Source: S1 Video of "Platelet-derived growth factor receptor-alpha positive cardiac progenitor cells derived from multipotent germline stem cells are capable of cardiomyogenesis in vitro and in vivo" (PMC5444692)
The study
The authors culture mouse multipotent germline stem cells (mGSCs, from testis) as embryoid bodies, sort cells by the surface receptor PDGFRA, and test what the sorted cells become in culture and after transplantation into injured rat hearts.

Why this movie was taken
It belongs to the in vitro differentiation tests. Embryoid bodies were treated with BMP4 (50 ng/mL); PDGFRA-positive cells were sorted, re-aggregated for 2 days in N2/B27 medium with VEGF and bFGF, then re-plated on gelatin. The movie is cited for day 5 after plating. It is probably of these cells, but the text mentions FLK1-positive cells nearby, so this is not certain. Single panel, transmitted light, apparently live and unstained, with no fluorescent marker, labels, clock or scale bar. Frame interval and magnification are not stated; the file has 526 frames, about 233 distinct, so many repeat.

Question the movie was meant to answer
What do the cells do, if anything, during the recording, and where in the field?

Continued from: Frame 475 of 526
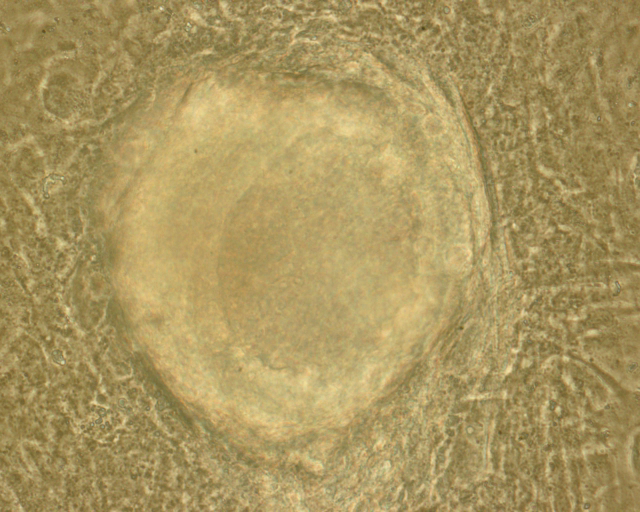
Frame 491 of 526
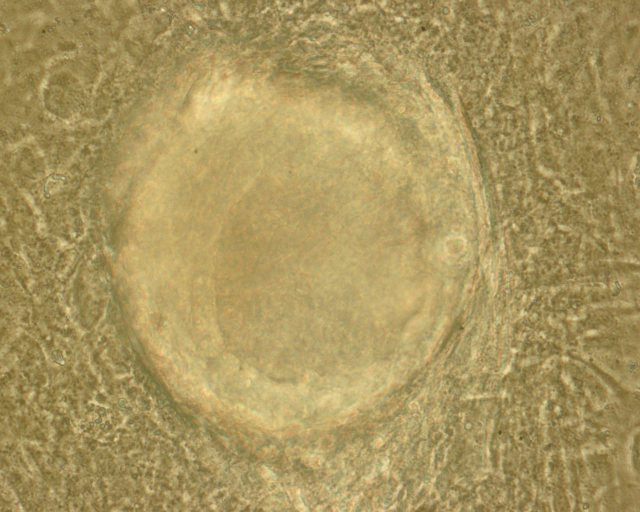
The aggregate beats again after an ordinary pause, so the long interval before the last beat was variation and not the start of slowing. Its wall rests unchanged through frame 486 and is strongly shortened by 488, about 29 to 35 frames after the previous onset. If these are immature cardiomyocytes, their pacemaker-like cells have reached threshold at the usual pace again, and the jump from rest to near-circular within two frames again fits nearly synchronous activation of coupled cells.

At 491 recoil has only begun: the inner boundary is re-forming, but the tapered end is still drawn in and the flank still bulges. The small rounded structure is sharper now than at 488. It is therefore probably passing through the focal plane as the wall sinks or rises back, which favours movement in depth over local late relaxation as the reason it seems to lag. The distant sheet stays still.

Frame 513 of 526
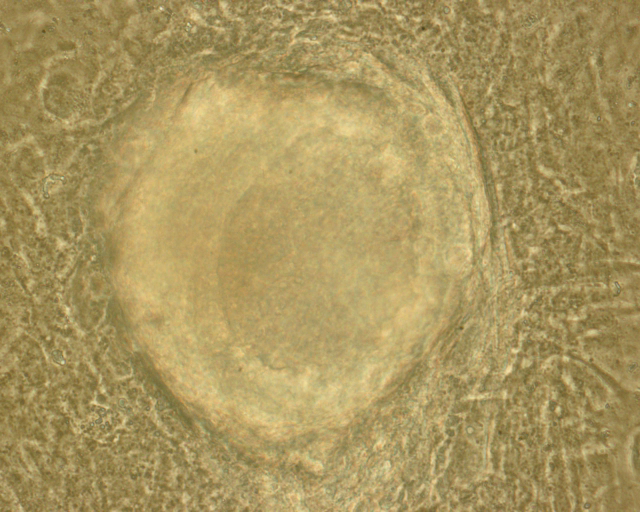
The aggregate finishes relaxing from the beat caught at frame 488 and then rests. By frame 495 its tapered end has pushed out again, the bulging flank has flattened and the inner boundary is back in place; little changes from there to frame 513. Recovery therefore ends within about seven frames of the contracted state, in line with earlier beats. If these are immature cardiomyocytes, calcium has probably been cleared and the elastic wall and matrix have restored the shape.

The wall opposite the tapered end recoils too. At frame 491 its shoulder is smoothed and its side drawn in; by 495 the shoulder's crease has returned and the side has spread back toward the neighbouring sheet. This supports force acting across the whole aggregate. The small rounded structure has already faded by 495, so it shows no separate lag here.

The rest is expected, since only 25 frames have passed since onset, fewer than the shortest interval so far. A range of 27 to 39 frames would place another beat between frame 515 and the end of the recording.

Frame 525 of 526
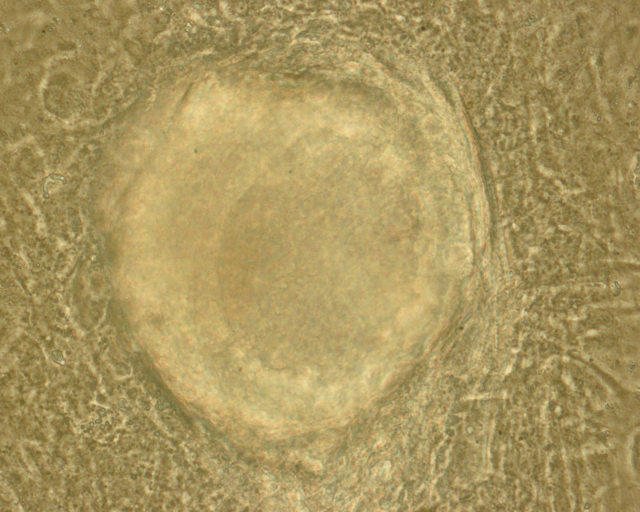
The aggregate beats once more and has almost fully relaxed as the recording ends. Its wall is at rest at frame 513 and strongly rounded by 515, 27 frames after the previous onset, equal to the shortest earlier interval, between frames 157 and 184. The last three intervals of 39, 33 and 27 frames could look like quickening, but equally short and long intervals occurred earlier without a trend, so irregular pacing is the better reading. In immature cardiomyocytes, varying rates of pacemaker depolarisation could explain it.

The wall is still drawn in at 519, mostly re-extended at 521 and close to rest by 523 to 525, so recoil again outlasts the two-frame upstroke. The small rounded structure is sharp at 515 and 519 and fades as the wall returns, again fitting movement in depth.

The distant sheet stays still to the end. The cells therefore contract spontaneously, repeatedly and reversibly within the aggregate, probably as coupled cardiac-like muscle, though movement alone proves neither cardiac identity nor where each beat starts.

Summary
An attached cell aggregate contracts as a unit, recoils and rests, over and over, within a largely motionless sheet. The likely mechanism is spontaneous depolarisation in immature cardiomyocytes, spread through gap junctions to calcium release and actomyosin shortening, but none of these steps is visible here.

The tapered end pulls in, the flank nearest the strands and the shoulder across from it bulge, and the wall rounds within about two to three frames, one or two captured pictures. Recoil usually takes about four to eight. There are 16 beats, starting near frames 18, 57, 89, 123, 157, 184, 222, 254, 285, 321, 353, 384, 416, 455, 488 and 515. Intervals are 27 to 39 frames, averaging about 33, each uncertain by two or three frames because pictures repeat. Short and long intervals are scattered through the recording, so the early last beat fits irregular pacing better than quickening. The resting shape at frames 351, 433 and 525 closely matches frame 1, so the contractions are reversible and show no fatigue. Rates in seconds are unknown.

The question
The movie clearly answers what the cells do: cells in the central aggregate contract repeatedly without visible stimulation, throughout the recording. Frame 89 (contracted) against frames 1 and 351 (rest) shows the shape change, frames 385 to 399 follow one beat, and the kymograph shows the recurrence. Movement is strongest at the tapered end, the flank nearest the strands and the shoulder across from it; the other flank beside the tapered end hardly moves. Cells at the foot are pulled in by about 2% of the aggregate's width and those along the opposite margin by about 1%. This inward pull fades to about 0.1% at the edge of the field, as expected of passive stretching.

It only partly answers where: the cells generating force and the pacemaker are not resolved, and even the beats caught partly shortened show no region consistently ahead. Cardiac identity is probable but unproven, as is the assignment to PDGFRA-sorted rather than FLK1-positive cells.

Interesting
1. The aggregate varies its beat interval, yet the wall deforms similarly each time, with no small contractions between beats. Variable pacemaking may trigger nearly all-or-none activation of coupled cells. In clusters of mouse primary cardiomyocytes, beat-interval fluctuation was likewise not reduced, and was sometimes larger than in single cells (PMC8178324). The pattern is clear, the mechanism moderately likely. Fast calcium or voltage imaging, with HCN, ryanodine-receptor and gap-junction blockers, would test it.

2. In all 16 beats the shoulder bulges as the tapered end shortens, then sinks slightly inside its resting line while that end re-extends. Tension around a nearly constant volume, perhaps a fluid-filled cavity, could make it bulge; the later inward step may be delayed contraction there or elastic overshoot. The sequence is clear, the cause unsure, because solid soft tissue could behave similarly and some movement is in depth. Faster optical sectioning with calcium imaging, or puncturing the aggregate, would distinguish these.

3. Beating stops at the aggregate's edge, although the sheet is in contact with it and is pulled by every beat. The sheet cells may be non-excitable, electrically uncoupled, or excitable but without enough contractile machinery. The confinement is clear, the cause unknown. Calcium imaging across the border, dye transfer, and staining for cardiac troponin T, connexin 43, smooth muscle and fibroblast markers would separate these.

